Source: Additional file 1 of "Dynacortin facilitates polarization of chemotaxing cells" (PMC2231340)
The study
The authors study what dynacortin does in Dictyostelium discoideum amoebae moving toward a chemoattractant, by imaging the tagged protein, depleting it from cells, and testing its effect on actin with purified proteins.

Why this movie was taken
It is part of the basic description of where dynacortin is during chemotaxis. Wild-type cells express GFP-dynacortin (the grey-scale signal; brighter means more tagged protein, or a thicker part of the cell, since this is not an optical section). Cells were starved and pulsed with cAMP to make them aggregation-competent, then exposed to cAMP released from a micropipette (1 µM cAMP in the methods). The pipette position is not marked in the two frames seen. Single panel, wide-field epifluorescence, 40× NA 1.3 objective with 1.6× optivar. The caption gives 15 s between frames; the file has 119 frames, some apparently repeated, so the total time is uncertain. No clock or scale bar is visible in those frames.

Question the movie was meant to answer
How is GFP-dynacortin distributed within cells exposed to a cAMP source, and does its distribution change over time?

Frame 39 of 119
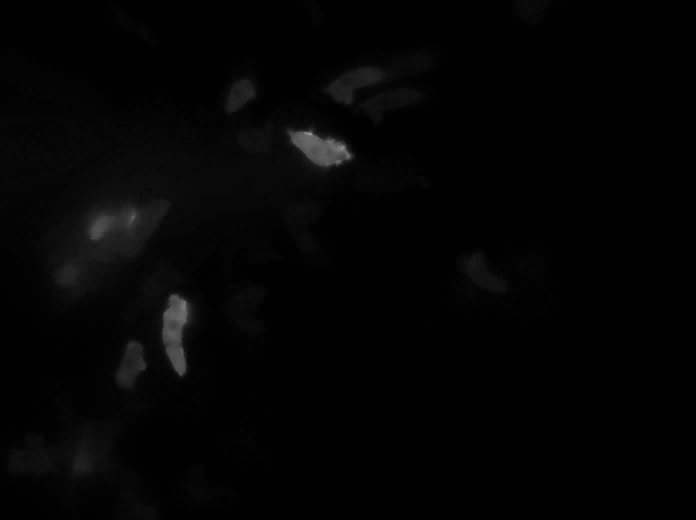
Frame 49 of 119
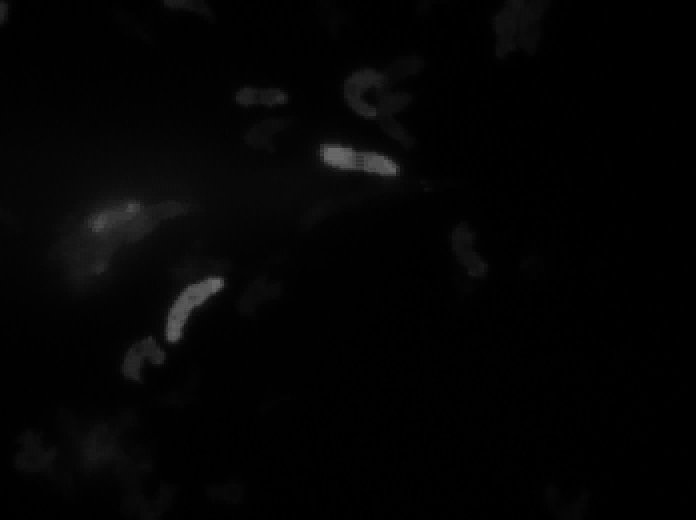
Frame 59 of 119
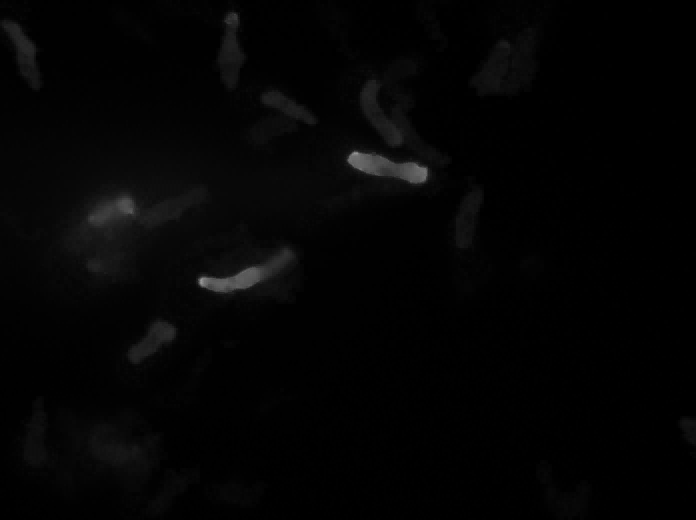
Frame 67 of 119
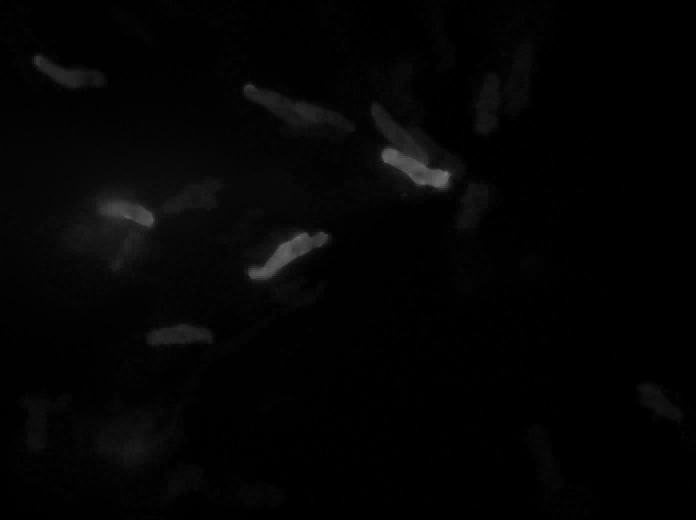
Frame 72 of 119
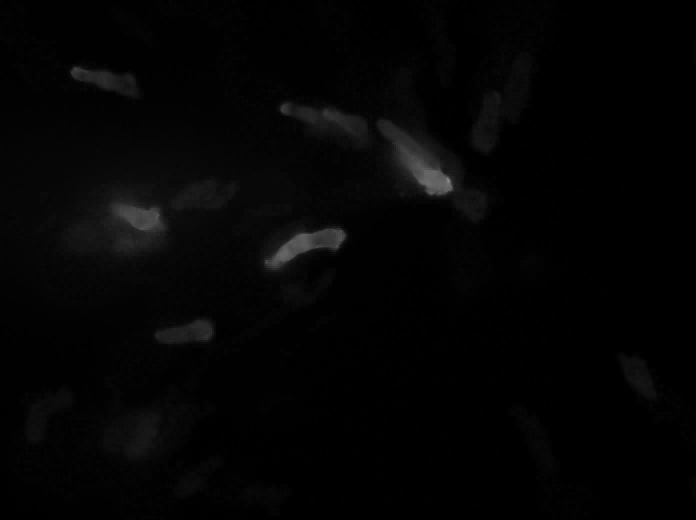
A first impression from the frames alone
A bright GFP-dynacortin line repeatedly marks the base of a dim new lobe, which then brightens. Seen: near frame 37, clearly at frame 51, and again near frames 63-64, a bright line lies behind a dimmer lobe. Within a few frames the lobe is brighter and the line is no longer distinct. Recurrence at the same cell's advancing end makes one chance overlap less likely. Inference: either the lobe starts poor in crosslinker and dynacortin arrives later, or membrane detaches as a bleb and leaves a cortical scar. If the first is right, new protrusions would begin softer and stiffen afterwards. A thin or out-of-focus lobe would also look dim, and blebs usually form and lose their scars faster than 15 s sampling can follow.

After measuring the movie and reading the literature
Blurred dim lobe advances past old bright edge
In one crawling amoeba, a bright band behind a dim new bulge sits about where the earlier bright front edge stood, and the bulge is blurred while it is dim; blur accounts for only part of the dimness, so whether the tagged protein arrives late cannot be decided.

The decisive tests are missing: this movie has no volume marker, membrane marker or focus series. A simulation I could run also went against the simplest dismissal, that the lobes are merely out of focus.

The question is whether the crosslinker dynacortin enters a new pseudopod with it or later. The first reader saw, three times in one Dictyostelium cell, a bright GFP-dynacortin line behind a dim lobe that then brightened.

The line is visible in all three episodes but is clear in one. In that one, at frame 51, an arc closes off the bright body with a dim lobe beyond. It stays still in the laboratory frame, near the zone where the bright front had been at frame 47, and fades from 96 to 75 as the tip moves on. In the third episode it lies within the earlier bright front zone, about 10 px behind its outer edge; in the first the position is ambiguous. A remnant of the old front is the natural reading, but that is inferred from position.

The brightening differs between episodes. Two small lobes reach body brightness in the next distinct frame; the large one rises to about three quarters of body and stops. In the large lobe, side edges sharpen from 3.05 to 1.77 px between frames 51 and 57 while fitted brightness stays at 59-63. Tip edges are blurred in the dim frames of all three episodes, with a sharp rear in two; but other tips of this cell are sometimes as blurred. Blurring the later sharp images recovers under half of the dimming in the first episode, about half in the third, and almost none at the centre of the large lobe. The remainder needs a thinner lobe, less protein, or simple advance of the edge over those pixels. These cannot be separated.

A bleb scar has the right geometry and is the nearest published case (PMC7007555), but unloaded scars there have a half-life of 4 s, while this line keeps most of its height for about 45 s if the caption's interval holds. In TIRF movie S2, two of three lobes in one cell brighten together with a bright spot, one lacks it, and landing on the glass would look alike. The paper's Figure 4B shows a pseudopod already enriched at 20 s, in drug-treated cells.

Nothing in the passages and the two figures seen reports a line or lag. I rate this as one well-resolved example of a remnant edge, a known kind of event. Delayed dynacortin arrival as described in the novel case gets 10%.

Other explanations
1. Bleb with cortical scar, 20%. For: arc at about the former edge, rounded dim lobe at frame 51; Dictyostelium bleb scars dissipate over a few tens of seconds (PMC7007555). Against: quantified half-life is 4 +/- 1 s in unloaded controls and 11-13 s under load, whereas this line keeps most of its height over frames 50-54 (about 45 s if the caption's 15 s holds, which repeated frames leave uncertain). Cells under buffer prefer pseudopods.

2. Crosslinker-poor protrusion with later dynacortin arrival, 12%. For: lobes in 2 of 3 episodes rise to body level in one distinct frame by more than simulated blur gives; in S2 one lobe rises 12, 26, 57. Against: the best-resolved lobe plateaus at about 0.75 of body; Fig 4B shows an already enriched pseudopod at 20 s, though in LY-treated cells; TIRF brightening may be a lobe landing. Pixels at the lobe edge in the dim frame are interior in the next, so brightening is also expected from advance alone.

3. Fold, ruffle or overlapping surfaces, 10%. Not excludable without a focus series.

4. Codec artefact as the source of the line, 3%. Frames 49-50 are degraded, but 51 and 53 resolve it.

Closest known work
PMC7007555 (opened, passages) is nearest: blebs leave the former cortex as an F-actin scar, decorated by coronin under load. Same: bright remnant of the old edge behind a dim protrusion. Differs: under agarose or load, with F-actin and coronin reporters and seconds-scale decay. Left as new: at most one well-resolved event of a dynacortin-bright line, mechanism untested, without an evident agarose overlay.

PMC9037949 (opened, passages): scar disintegration and new cortex in blebs under agarose at 0.8-2 s per frame; same geometry, with a membrane marker.

PMC2231340 (opened, passages): front enrichment, no lag.

PMC7725310 (opened, passages): pseudopod start and stop; no crosslinker lag in what I read.

PMC7425996 (opened, passages): adhesion and Scar/WAVE; no lag or remnant line in what I read.

PMC6375592, PMC5800805 (not opened, abstracts).

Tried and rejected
My first reading, that the dim-to-bright change is mostly focus, was tested by forward blur and failed as a full account. Automated band scoring was not specific (12/22, 5/19). Erf fits for cell 2 at frames 57 and 59 hit their bound, so only 60 and 61 count. Tip-edge fits are variable (episode 1 offsets range 2.9-10 at frame 37), and the rear control fails at 36-37. Other tips were also broad without a dim lobe: sigma 3.8 at frame 47, 7.9 at 34 and 3.2 at 60, so tip blur is not exclusive to the episodes. Frame 64 in a check merged two cells and was dropped. Signal summed ahead of the line only tracks growth. In S2 the bright spot rises with the lobe in 2 lobes rather than preceding it, and a third lobe has no band; one pair straddles a suspected codec keyframe at frame 25.

